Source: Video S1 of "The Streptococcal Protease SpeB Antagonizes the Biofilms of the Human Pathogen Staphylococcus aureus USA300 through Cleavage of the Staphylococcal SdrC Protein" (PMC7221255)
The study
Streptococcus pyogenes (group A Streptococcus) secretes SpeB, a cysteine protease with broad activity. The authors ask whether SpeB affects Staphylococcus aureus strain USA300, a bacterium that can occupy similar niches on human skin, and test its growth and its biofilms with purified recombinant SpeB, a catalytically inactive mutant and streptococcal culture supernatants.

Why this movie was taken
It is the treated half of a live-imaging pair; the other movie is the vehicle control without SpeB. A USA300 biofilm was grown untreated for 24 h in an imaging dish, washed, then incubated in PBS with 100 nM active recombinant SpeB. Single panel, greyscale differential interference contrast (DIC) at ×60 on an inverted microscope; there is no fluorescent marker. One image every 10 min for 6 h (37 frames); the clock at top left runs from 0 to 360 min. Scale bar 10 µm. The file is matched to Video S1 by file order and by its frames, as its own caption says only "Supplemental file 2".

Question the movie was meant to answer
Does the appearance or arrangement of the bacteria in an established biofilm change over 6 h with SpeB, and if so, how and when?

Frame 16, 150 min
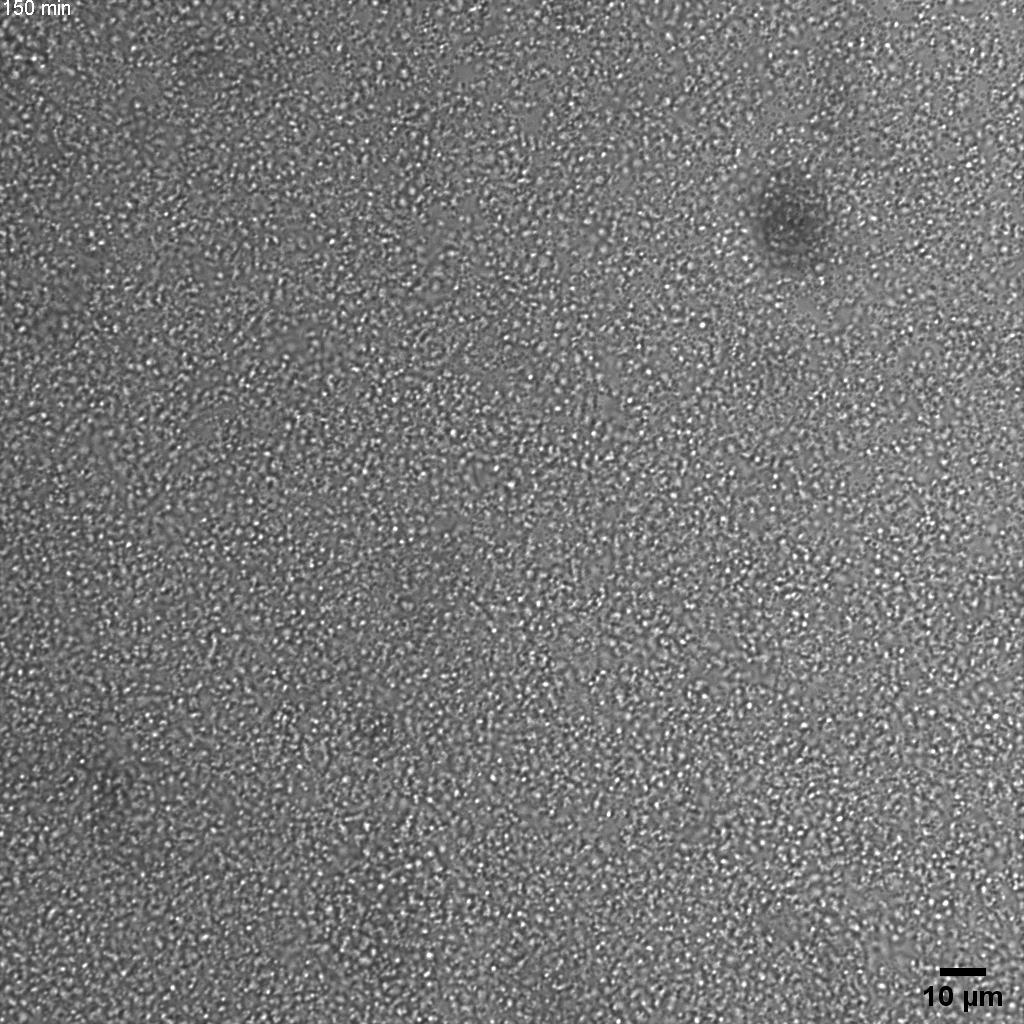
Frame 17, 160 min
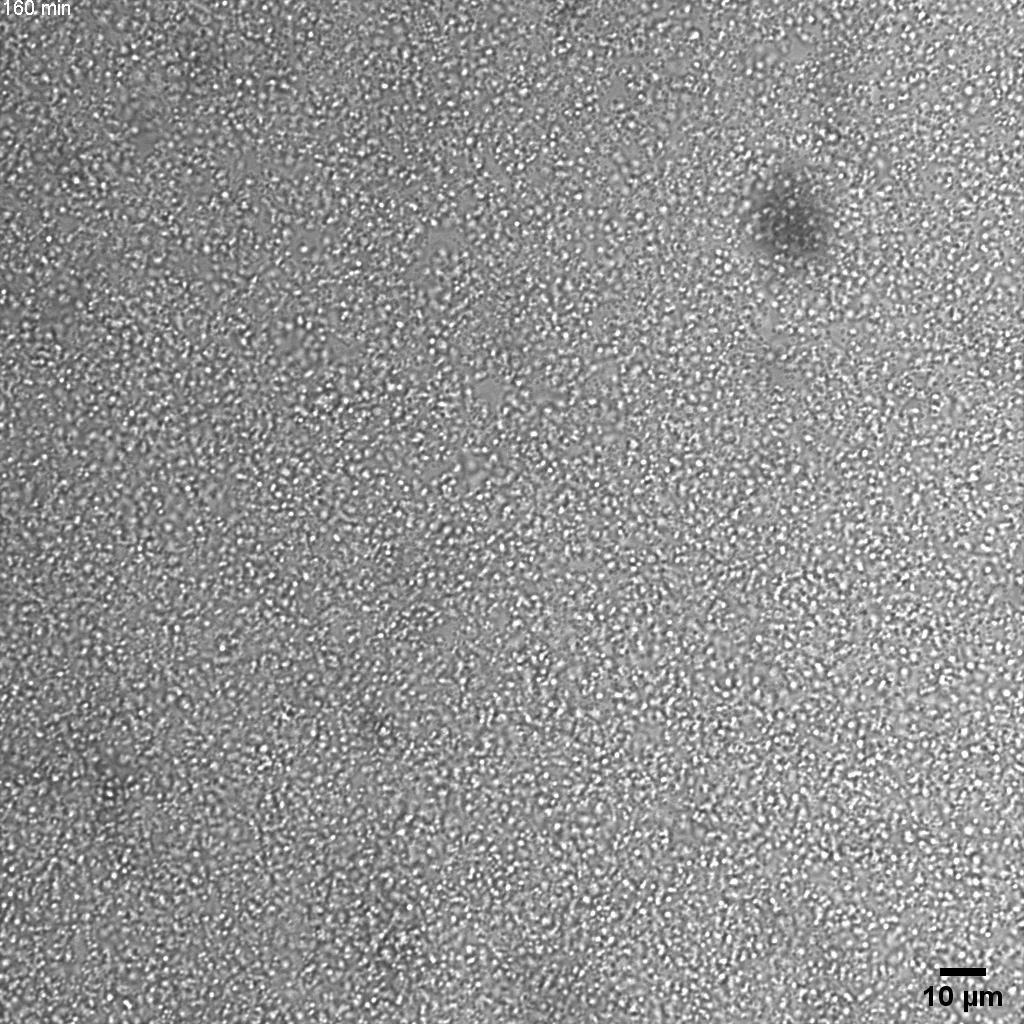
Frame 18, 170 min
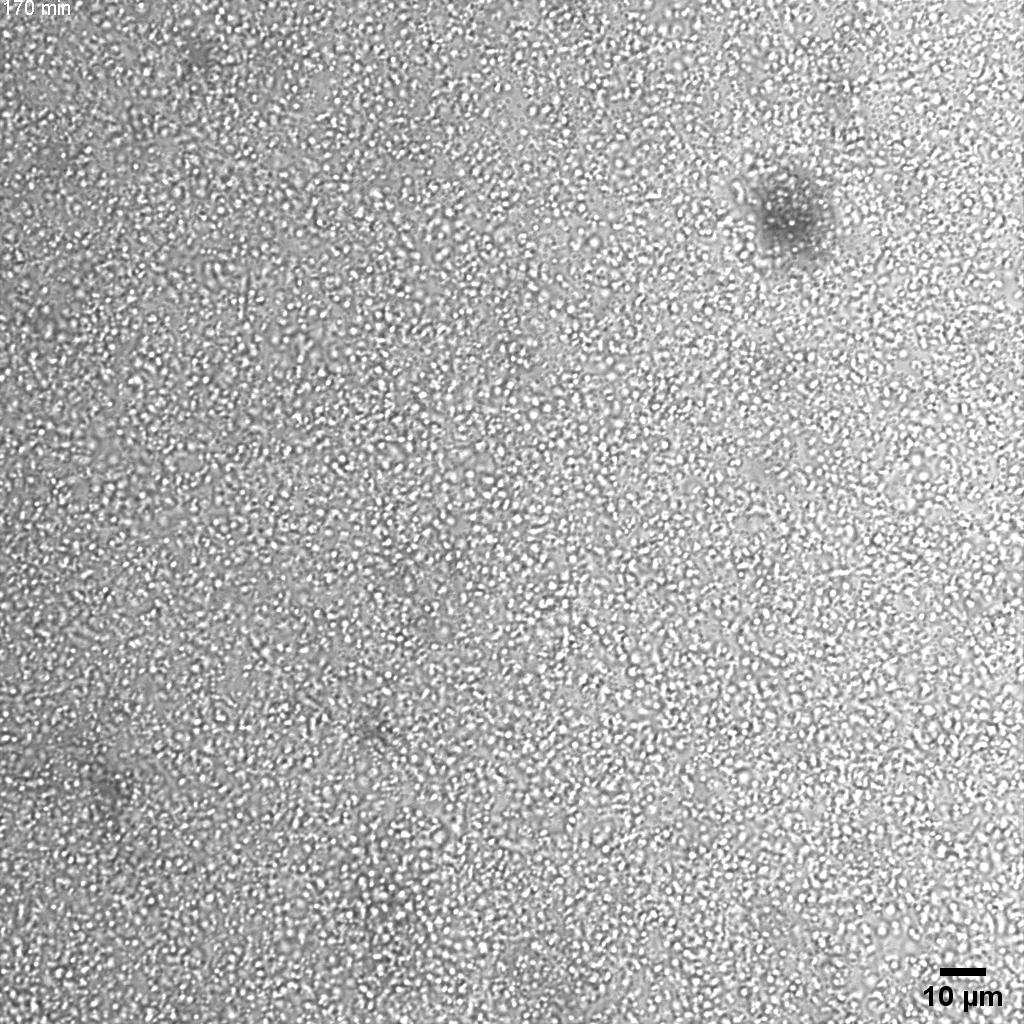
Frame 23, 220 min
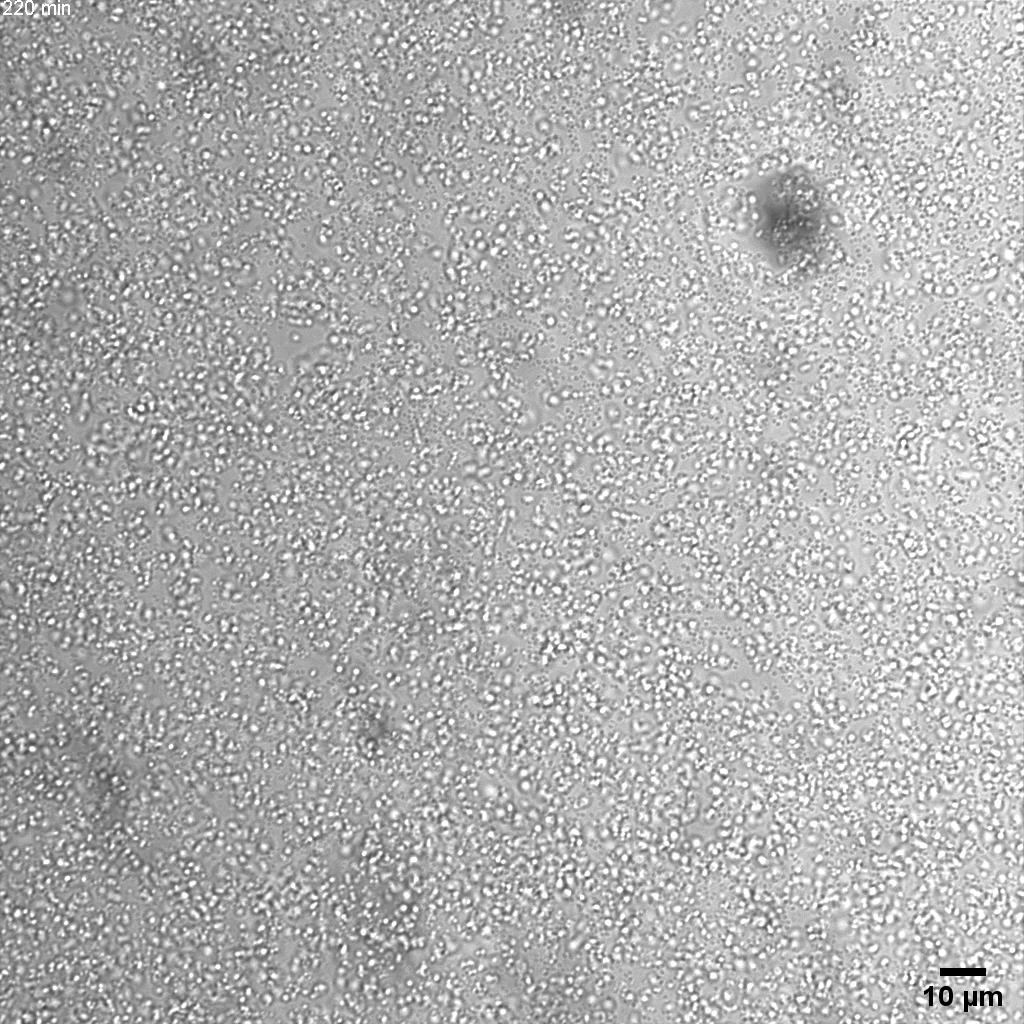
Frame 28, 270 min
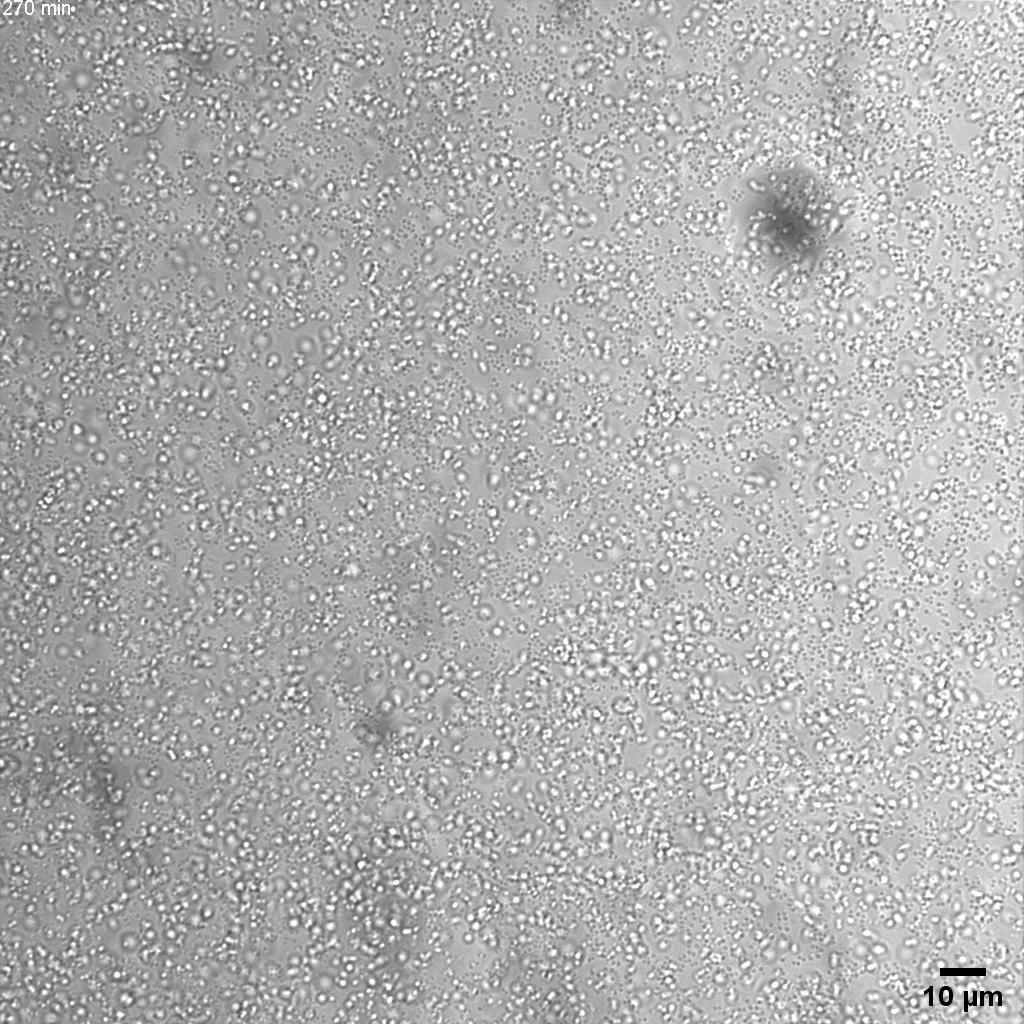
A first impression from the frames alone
SpeB leaves two populations: exchanging cocci above and a fixed minority on the dish. Seen: bright cocci change neighbours in every 10 min interval, while small, uniform dark dots beneath them keep their rows, pairs and groups. Some dots weakly match cells of the 0 min lawn. Known: a free 1 µm coccus would lose its place within about a minute, so the dots are held. Inference: the links SpeB cuts between cells and the links to the surface may differ chemically. Surface attachment could use wall teichoic acid, DNA or proteins shielded beneath the cell, or only some cells may carry a resistant adhesin. A protease-tolerant basal layer could reseed a biofilm after dispersal.

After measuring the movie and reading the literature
Staph cells on the dish stay put
In a staphylococcal biofilm treated with a streptococcal protease, loose cells change places while more than two thousand cells on the dish keep their positions for hours, with a small loss; the untreated biofilm also has a held component, so the protease need not have created it.

What is missing comes first. One movie per condition exists, with no inactive SpeB, flow, stain or z-stack. Whether the held cells use different chemistry, resist SpeB, live or could reseed cannot be tested here. Loss of held cells cannot be scored in the crowded control.

The observation is real. After correction for stage drift, the five-frame median removes the loose bright cells and leaves coccus-sized dark dots. In frames 23-32, 3056 dots are present in at least 8 of 10 frames, against 5 when frames are misaligned on purpose; 2616 of them (86%) are seen again in the last five frames. Their pattern is as strong after 100 min as after 10. Bright cells mostly exchange, but 21% are re-found at the last interval against 6% by chance, so not all are free. Before frame 23 the held layer is statistically present but single dots are far less certain.

The dots are very probably cells on the dish. They are about 0.9 µm wide, lie in pairs and rows, and follow the stage. Late dots coincide with 0 min cells in 26% of cases against 17% at displaced sites, with the same shift in nine of nine tiles. This excess is modest, and a cruder whole-image test was not significant, so some dots may be cells that re-settled in the first hour.

The interpretation is only partly supported. The untreated control has a held component too: its pattern decays to a plateau lasting over four hours, and 7347 dots persist against 2821 by chance. SpeB therefore need not create the split. In the treated movie neighbours exchange faster and loose cells thin enough to reveal the layer. Ordinary multipoint adhesion of S. aureus to glass is sufficient; a resistant subset is possible but unneeded.

I first read the layer as peeling one way. A false-dot test cut that back: of 212 apparent losses, about 56 are expected by chance. In the strict set 50 of 3056 are lost and 0 of 3225 gained, but glass was rarely visible early, so up to about 24 gains are allowed; at the strictest threshold loss and gain are not separated. A small loss is likely; absence of re-attachment is unproven.

The passages read report only clumps becoming single cocci; Fig. 4 shows faint unmarked points, and its 'time zero' looks like the 10 min frame. Nearest known is proteinase K dispersal of S. aureus biofilm, followed by exodus. What remains new is the cell-level view of the held layer under SpeB.

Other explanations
1. Glass marks or debris, about 5%. For: uniform, static. Against: coccal size and spacing, frame 1 match, and about 50 of 3056 vanish singly while neighbours stay.
2. Camera or optical pattern, under 1%. Against: follows drift.
3. Cells released at 10-70 min that re-stuck, about 25% as main source. For: clumps spread within 10 min, weak tracking then. Against: frame 1 match; few gains after 220 min.
4. A resistant subset or distinct surface chemistry (first reader), about 20%. For: at least 86% of strict dots are re-found late after hours in SpeB, and the clear loss is small. Against: a held component without SpeB; needs inactive SpeB, other enzymes and mutants, none filmed.
5. Dead cells or ghosts, about 15%. No stain, not excluded.
6. The small loss is a detection error, about 20%. For: false dots inflated the looser count. Against: the strict set has only 5 chance dots and the gallery shows single losses beside kept neighbours.
7. The small loss, if real, is due to PBS or ordinary detachment, not SpeB: about 50%; control cannot score it.

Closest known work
PMC2329812 (passages opened), nearest: proteinase K disperses established S. aureus biofilm over 12 h in flow cells. Same: protease dispersal. Differs: flow, strain, biofilm-scale confocal; no tracking of held cells in the passages read.
PMC6960292 (passages opened): 'exodus' of an S. aureus subpopulation from its surface. Same: some leave, some stay. Differs: nuclease, flow, early growing biofilm.
PMC5491521 (passages opened): S. aureus on glass adheres irreversibly through many tethers. Same: held cocci. Differs: no biofilm or protease.
PMC8584566 (passages opened): wall proteins contribute less on hydrophilic surfaces; teichoic acids contribute to adhesion. Differs: force spectroscopy on mutants.
PMC5203895 (not opened; abstract opening): treats adhesion and cohesion of MRSA biofilms separately.
Left as new: only the cell-level view of the held layer under SpeB.

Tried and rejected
One-way peeling as the headline: withdrawn. 56 of the 212 losses are expected from false dots, the strict count is 50 of 3056, and loss versus gain is not separated at the strictest threshold or in the last pair of windows. Survival of 0.88 is replaced by about 0.95. Rising dot matches as growing attachment: rejected as proof, since covering cells thin out too. Unregistered long-lag correlation: blind to the layer because of drift. Whole-image match to frame 1: inconclusive. Loss by neighbour number (8.1% to 3.3%): used the inflated set, not claimed.

